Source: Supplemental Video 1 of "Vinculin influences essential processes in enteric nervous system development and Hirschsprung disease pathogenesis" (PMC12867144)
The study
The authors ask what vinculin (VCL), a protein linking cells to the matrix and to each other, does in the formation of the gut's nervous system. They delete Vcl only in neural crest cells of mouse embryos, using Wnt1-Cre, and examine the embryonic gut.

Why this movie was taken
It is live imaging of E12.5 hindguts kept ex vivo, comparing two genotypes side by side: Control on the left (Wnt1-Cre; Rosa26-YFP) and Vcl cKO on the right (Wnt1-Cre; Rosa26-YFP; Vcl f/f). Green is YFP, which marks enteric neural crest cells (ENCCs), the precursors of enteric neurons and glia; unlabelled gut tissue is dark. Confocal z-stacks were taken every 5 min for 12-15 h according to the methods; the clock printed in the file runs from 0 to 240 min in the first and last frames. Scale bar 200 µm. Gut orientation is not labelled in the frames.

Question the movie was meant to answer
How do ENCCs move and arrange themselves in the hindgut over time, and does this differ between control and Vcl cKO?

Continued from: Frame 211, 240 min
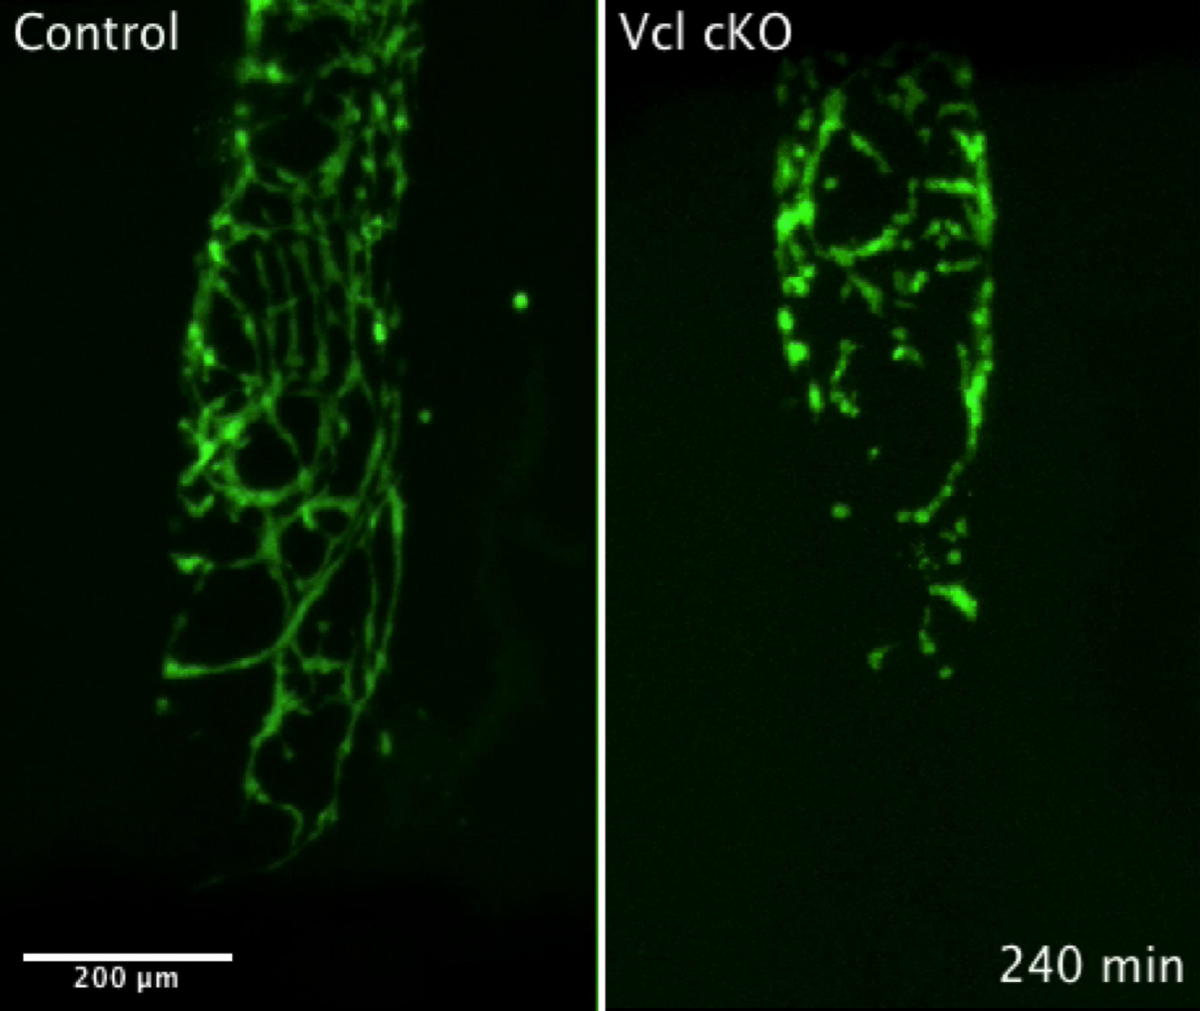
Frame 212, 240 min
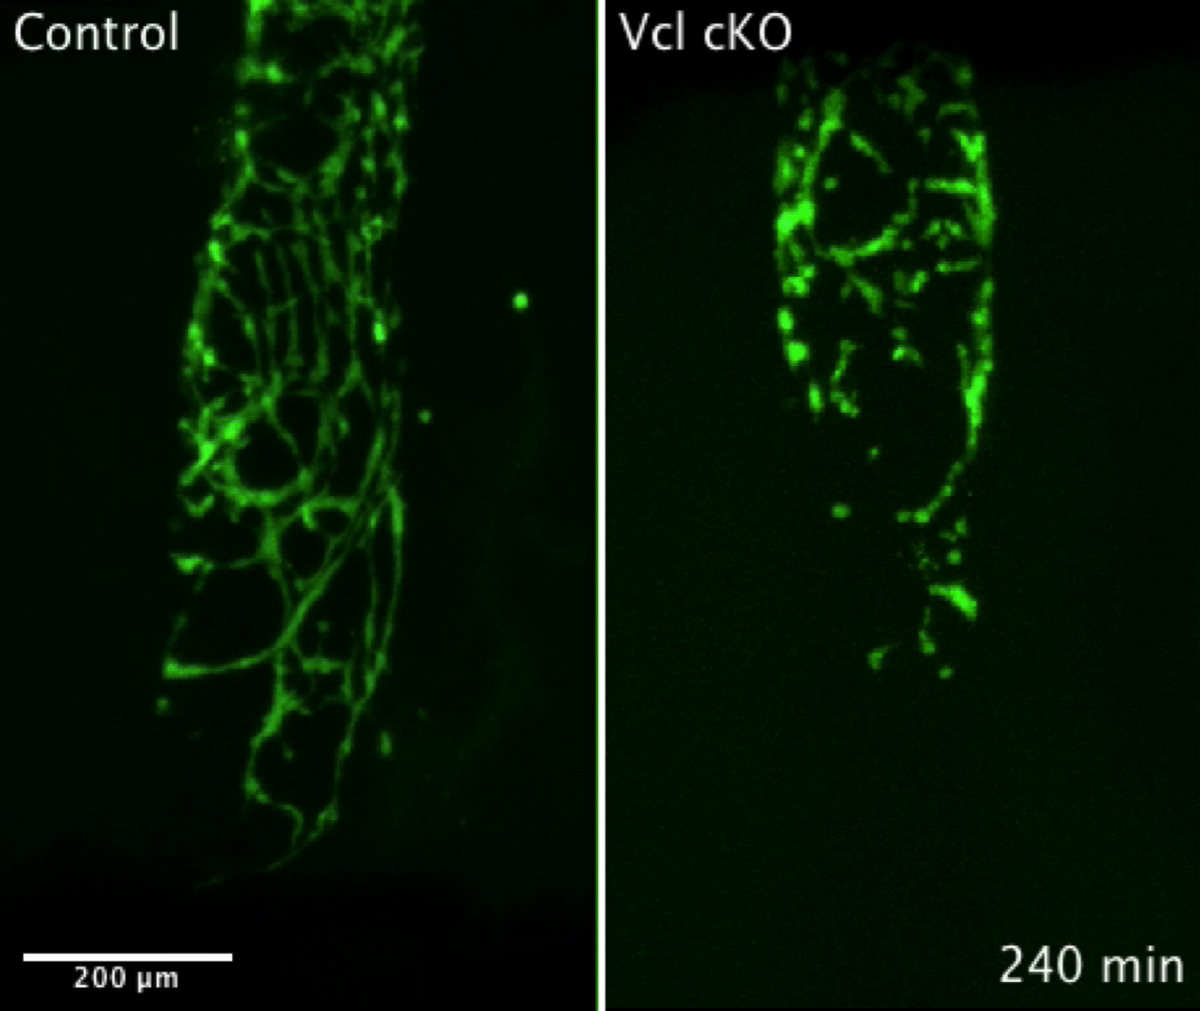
The crest cells show no new behaviour here: the clock still reads 240 min and every strand, gap and isolated body matches the previous view, so this is the same time point held at the end of the movie. The stillness therefore says nothing about migration stopping in either gut.

The movie leaves control cells in a continuous network whose loops reach almost to the wavefront, and Vcl cKO cells in interrupted wall chains, short internal strands and separate bodies at the front. Because the mutant was already sparse at 0 min, much of this difference arose before imaging, and the four hours show mainly that its contacts form without building a comparable network. Poorly reinforced adhesion probably contributes, but YFP reports neither adhesion force nor cell survival. Four hours also cannot show whether mutant cells would later catch up.

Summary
Enteric neural crest cells colonize the hindgut as linked chains: protrusions pull on matrix while cell–cell contacts keep followers attached. From other work, vinculin reinforces integrin and cadherin adhesions under load (PMC5501900). At 0 min, controls already formed a looped network, whereas Vcl cKO cells formed sparse, separate chains. Both populations protruded, branched and swapped contacts throughout.

Control strands broke repeatedly (65–125, 205–225 min) but mostly rejoined. By 240 min, the central front had extended about 130 µm and fused with the process of a formerly separate cell into a closed loop, although that cell's leading end gained only about 10 µm along the gut. The area occupied by YFP cells beyond the original fork rose almost fourfold. Mutant YFP area rose early in the rear (mostly by 40 min) and then steadily between rear and leading chain, roughly doubling, through arrival, division, spreading or a change in depth. The front gained no lasting area. The foremost mutant tip gained roughly 85 µm, nearly all before 110 min, and about 35 µm of that was shared with the chain behind, probably gut lengthening or sliding. The mutant front broke into many pieces between 100 and 145 min, while one wall joined up behind it: a 65 µm gap closed by 125 min and a second link lasted from about 135 min.

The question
The movie answers partly. Control cells move as a continually remodelled, mostly connected network whose attached front extends and fills in (0, 65, 205, 240 min). Vcl cKO cells protrude and make contacts, but are sparse, break into separate bodies at the front and stop advancing from about 115 min, while cells accumulate behind. The farthest tip does not separate the genotypes; connectivity and filling of the front do. Much of the difference predates 0 min, and normal crest cells also swap neighbours and detach (PMC3725693), so breakage alone is not the mutant trait. With one gut per genotype, no cell tracking and unlabelled orientation, the movie cannot establish cause, directionality or reproducibility, nor separate weak adhesion from low cell number.

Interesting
1. The mutant front uncouples. Its tip moves ahead while the continuous chain behind ends about 65 µm farther back at 240 than at 0 min, even though that chain becomes better tied to the rear. Followers may fail to hold leaders. The uncoupling is fairly clear, its cause uncertain. Test with a membrane reporter, N-cadherin imaging, and rescue with vinculin mutants defective in talin or α-catenin binding.

2. Mutant cells become compact late, including along a wall chain (205–240 min), and an isolated cell separates into two bodies by 95 min that later touch, part and rejoin. Compaction could reflect weak anchorage, mitotic rounding, early differentiation or damage; the two bodies could be daughters or one stretched cell. Vinculin loss also delays mitotic entry in chick neural tube (PMC10609122), so cell number needs checking. Test with phospho-histone H3, cleaved caspase-3, HuC/D and paxillin staining and a nuclear reporter.

3. A control cell ahead of the network advances little, yet its process becomes part of the front's loop. This agrees with solitary crest cells elsewhere, which wander randomly and advance far less than cells in contact (PMC4101823); mutant cells may stall partly because they are isolated. Forward cells may act as scaffolds that the network joins. This is tentative. Test by photoconverting or ablating such cells, and by diluting control cells to mutant density.

